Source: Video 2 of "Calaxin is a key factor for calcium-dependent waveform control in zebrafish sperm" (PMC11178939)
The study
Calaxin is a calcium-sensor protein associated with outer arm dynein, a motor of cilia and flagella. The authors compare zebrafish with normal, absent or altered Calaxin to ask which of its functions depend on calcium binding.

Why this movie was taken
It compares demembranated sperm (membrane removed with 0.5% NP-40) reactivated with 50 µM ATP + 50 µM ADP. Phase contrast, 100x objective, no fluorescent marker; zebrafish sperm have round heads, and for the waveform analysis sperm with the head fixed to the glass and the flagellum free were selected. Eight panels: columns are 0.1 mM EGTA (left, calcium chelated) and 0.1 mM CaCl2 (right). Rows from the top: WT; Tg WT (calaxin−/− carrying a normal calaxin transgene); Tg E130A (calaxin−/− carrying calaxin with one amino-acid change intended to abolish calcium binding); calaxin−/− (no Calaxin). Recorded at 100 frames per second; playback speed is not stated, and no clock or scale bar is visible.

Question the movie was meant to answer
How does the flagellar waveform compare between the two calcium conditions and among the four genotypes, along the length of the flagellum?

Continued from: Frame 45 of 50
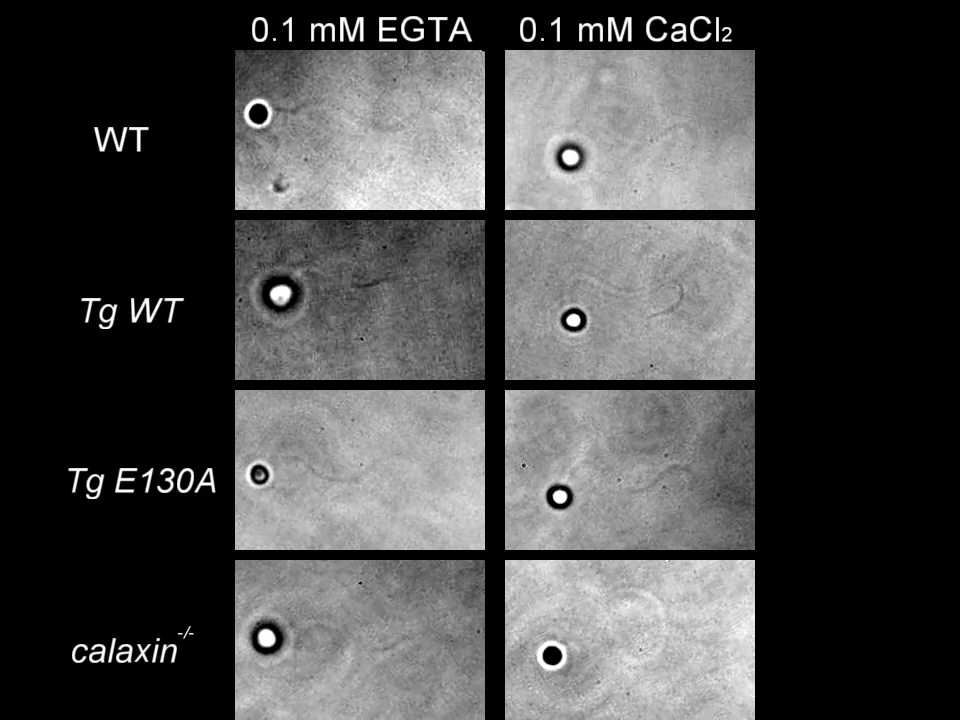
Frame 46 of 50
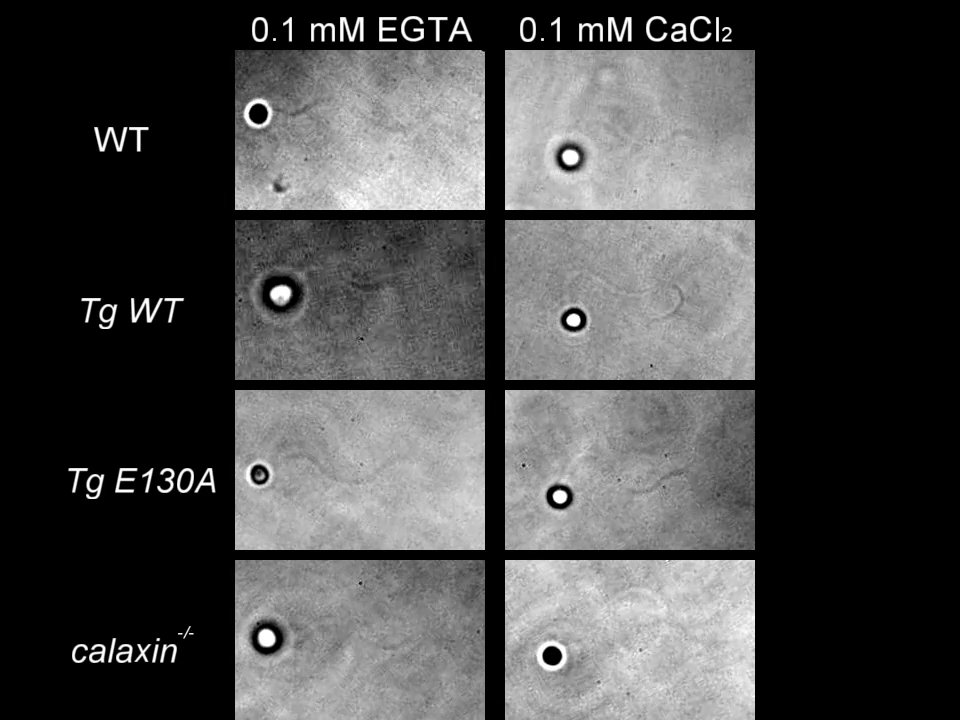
The axonemes advance their current beats by a step. The clearest even wave is E130A in EGTA, where a crest near the head, a mid-flagellar trough and a distal crest share one flagellum, each turning through about 70°. Similar angles to both sides are what balanced switching between dynein sides should give, and this pattern needs neither free calcium nor the intact calcium site. WT in EGTA deepens a trough beside its head, and calaxin−/− in EGTA starts one at its base.

In calcium the balance is lost. The Tg WT axoneme carries its hook still closer to the tip, with only a shallow opposite bend between it and the growing proximal arch. E130A has a proximal arch and a smaller hook near its tip. Calaxin−/− closes its outer flagellum into an almost complete ring, with little reverse bending apart from the shaft near the head. Calcium thus seems to favour one bending side in these axonemes, and in the one without Calaxin that bias reaches the tip.

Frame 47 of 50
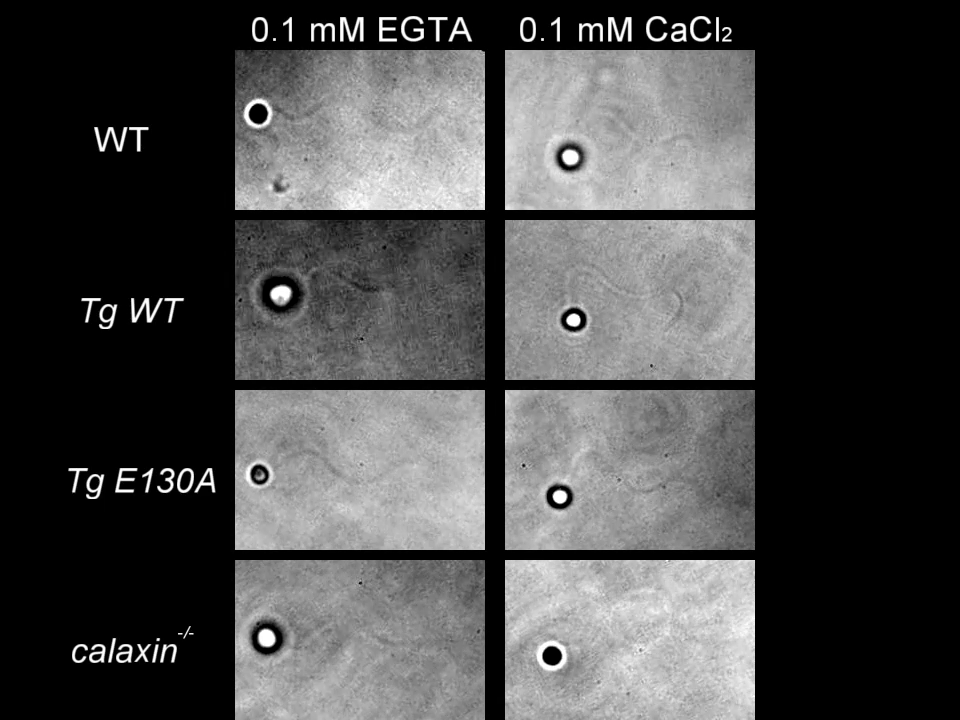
The axonemes in calcium now overlap two beats. The Tg WT hook opens a little as it nears the tip, while the arch beside the head grows to about 145° and runs into the shallow reverse bend. Sliding is thus building the next large bend as the old one runs out. This axoneme was in a similar state about 20 and 40 frames ago, again supporting a cycle of about 20 frames. WT likewise shows a proximal arch and a smaller distal one, and E130A shows a proximal arch, a trough and a distal crest, so bends of both senses coexist with the altered calcium site. Calaxin−/− keeps its ring and draws it smaller and nearer the tip, instead of letting it open.

In EGTA, WT broadens the trough at its base while a second trough lies farther out, about one wavelength apart. Tg WT shows a proximal crest and descending limb, and E130A moves its crest slightly outward. Calaxin−/− forms a trough beside its head where a crest lay two frames ago, so its base switches sides quickly without Calaxin.

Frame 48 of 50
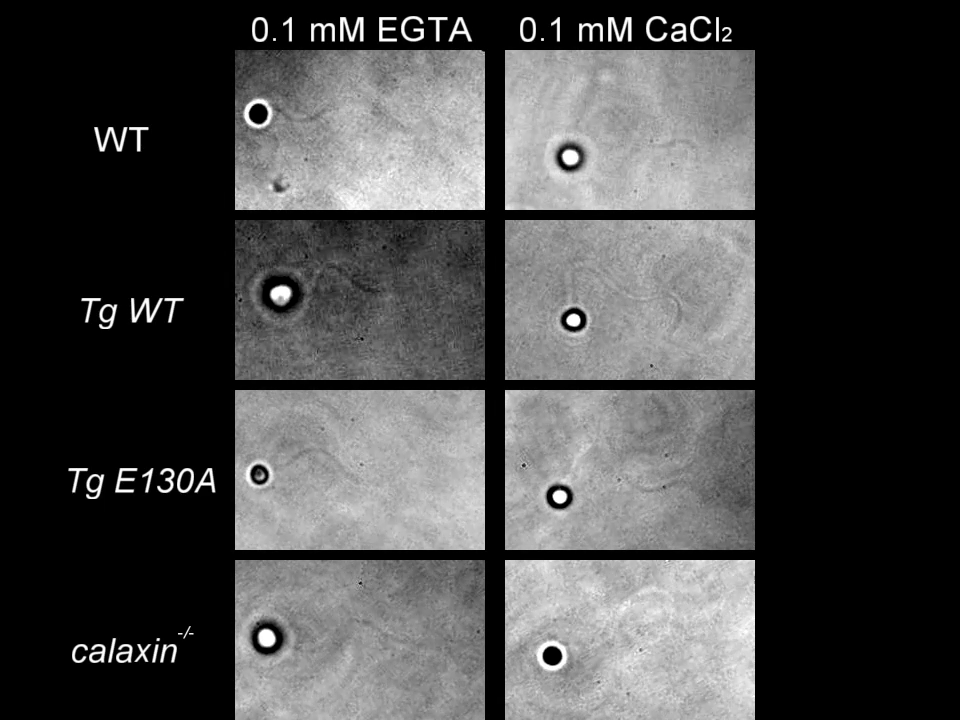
The axonemes advance their existing bends. In calcium, the Tg WT hook moves further down the distal flagellum and continues to open, while its proximal arch rises, so the old bend is leaving the tip as the next one grows. WT shows the same pairing, and E130A raises its proximal arch with a trough in mid-flagellum.

Calaxin−/− in calcium now crosses its tip over its own shaft, forming a closed loop at the end of a rising shaft. Its outer flagellum therefore bends through a larger angle than the Tg WT hook, without Calaxin. In earlier zebrafish work, calaxin−/− sperm lost outer arm dynein from the distal flagellum and propagated bends poorly there (PMC10139691), so the loop may reflect distal inner arms acting with few outer arms, although dynein is not visible here.

In EGTA, WT carries a smoother trough beside its head, with a crest and descending segment farther out. Tg WT shows a rounder proximal crest, E130A a crest with a descending limb, and calaxin−/− a trough followed by a crest. Dynein sliding is probably still building these proximal bends.

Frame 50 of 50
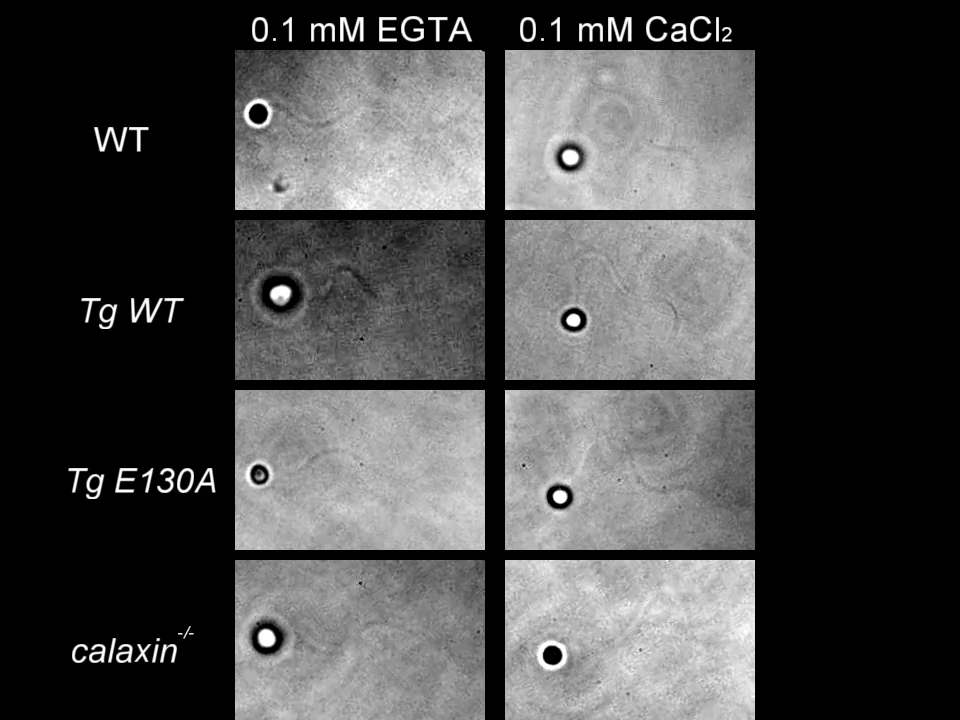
The axonemes move their bends outward over these last two steps, and Tg WT in calcium begins its next large bend. Its proximal arch grows to about 170° while the distal hook opens to about 90° near the tip, a state seen about 20 and 40 frames ago. This third appearance supports a cycle of about 20 frames, nearly twice the 11 or so in EGTA. WT in calcium likewise lets its distal hook run out as a proximal arch grows, and E130A raises a tall arch. Calaxin−/− in calcium tightens its loop into a smaller coil near the tip, at the end of a rising shaft.

In EGTA, WT carries its proximal trough outward, and Tg WT sharpens and advances its crest as a reverse bend forms beside the head, probably as active dynein switches sides. E130A moves its crest outward, and calaxin−/− shows an S-wave.

Overall, the calcium cell of every genotype beats more slowly and bends mainly to one side, including E130A and calaxin−/−. The cell without Calaxin differs by coiling its outer flagellum, but one cell per condition cannot establish how much of this depends on Calaxin.

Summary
These sperm are permeabilized motors: buffer ATP powers dynein arms that slide doublet microtubules, and structural links convert sliding into bends. Switching of active dynein between opposing sides probably starts each new bend near the head as older ones travel outward. Flagella of all four genotypes bent actively in both buffers throughout. The 50 frames span about 0.5 s if played frame-for-frame.

In EGTA, bends of both senses followed each other along the flagellum, every 11 frames in WT, 11–12 in Tg WT, 10 in E130A and about 8 in calaxin−/− (nominally 9–12 Hz). In calcium the cycles lengthened to about 15, 20, 16 and 18 frames (nominally 5–7 Hz). Tg WT built a large proximal arch (frames 7–14, 28–35), carried it outward at a steady pace of about 3% of the flagellum per frame as a narrow hook (21, 42), and lost it near the tip as the next arch formed (28, 50). WT and E130A ran the same sequence. Calaxin−/− instead closed its outer flagellum into a ring (11–12, 29, 47) that tightened and ran off the tip.

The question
For these eight cells, the movie answers it. In EGTA the waves are shallower and more even: about 50–75° to either side in WT and E130A and 50–90° in calaxin−/−. Tg WT is less even, with a bend of about 120° in mid-flagellum. In calcium every genotype is strongly asymmetric. One bend of about 150–210° alternates with reverse bends of about 40–70° in WT, Tg WT and E130A, and travels the whole flagellum. E130A looks like WT, so the altered site seems not to be needed for this waveform. Calaxin−/− also responds to calcium, but differs in its outer half: the large bend reaches about 290–330°, and reverse bending is seen only nearer the head. Calaxin therefore does not seem necessary for calcium-induced asymmetry, but may keep the distal flagellum from over-bending. With one cell per condition, this is a pattern to test, not a ranking.

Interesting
1. The calcium cell takes about 1.4 to 2.2 times as many frames per beat as the EGTA cell in all four genotypes, calaxin−/− included. Calcium may delay the dynein side-switch through a sensor other than Calaxin. In reactivated *Ciona* sperm, calcium made waves asymmetric without a significant change in beat frequency (PMC10061002), so this may be specific to zebrafish, to these low-ATP conditions with ADP, or to these cells. Confidence is high for the difference between these cells, low for the cause. Measure frequency in many sperm while exchanging EGTA and calcium buffers on the same cell.

2. Calaxin−/− coils its distal flagellum in calcium. Zebrafish calaxin−/− sperm lose outer arm dynein distally (PMC10139691), and in this study's companion movie armc4−/− flagella, which lack outer arms, are also strongly curled in calcium and look straighter with vanadate. Calcium may bias inner arms toward one side, with outer arms needed to drive the opposing bend. Confidence is moderate for the shape, low for the cause. Map outer arms and curvature along the same flagella, and restore Calaxin or E130A protein to calaxin−/− axonemes.

3. E130A keeps the WT-like calcium waveform. It may retain some calcium binding, or Calaxin's docking role may be enough while calmodulin or another sensor at the radial spokes or central pair sets the asymmetry. Confidence is low. Measure E130A calcium affinity, titrate calcium across all genotypes, and test calmodulin with inhibitors or mutants.

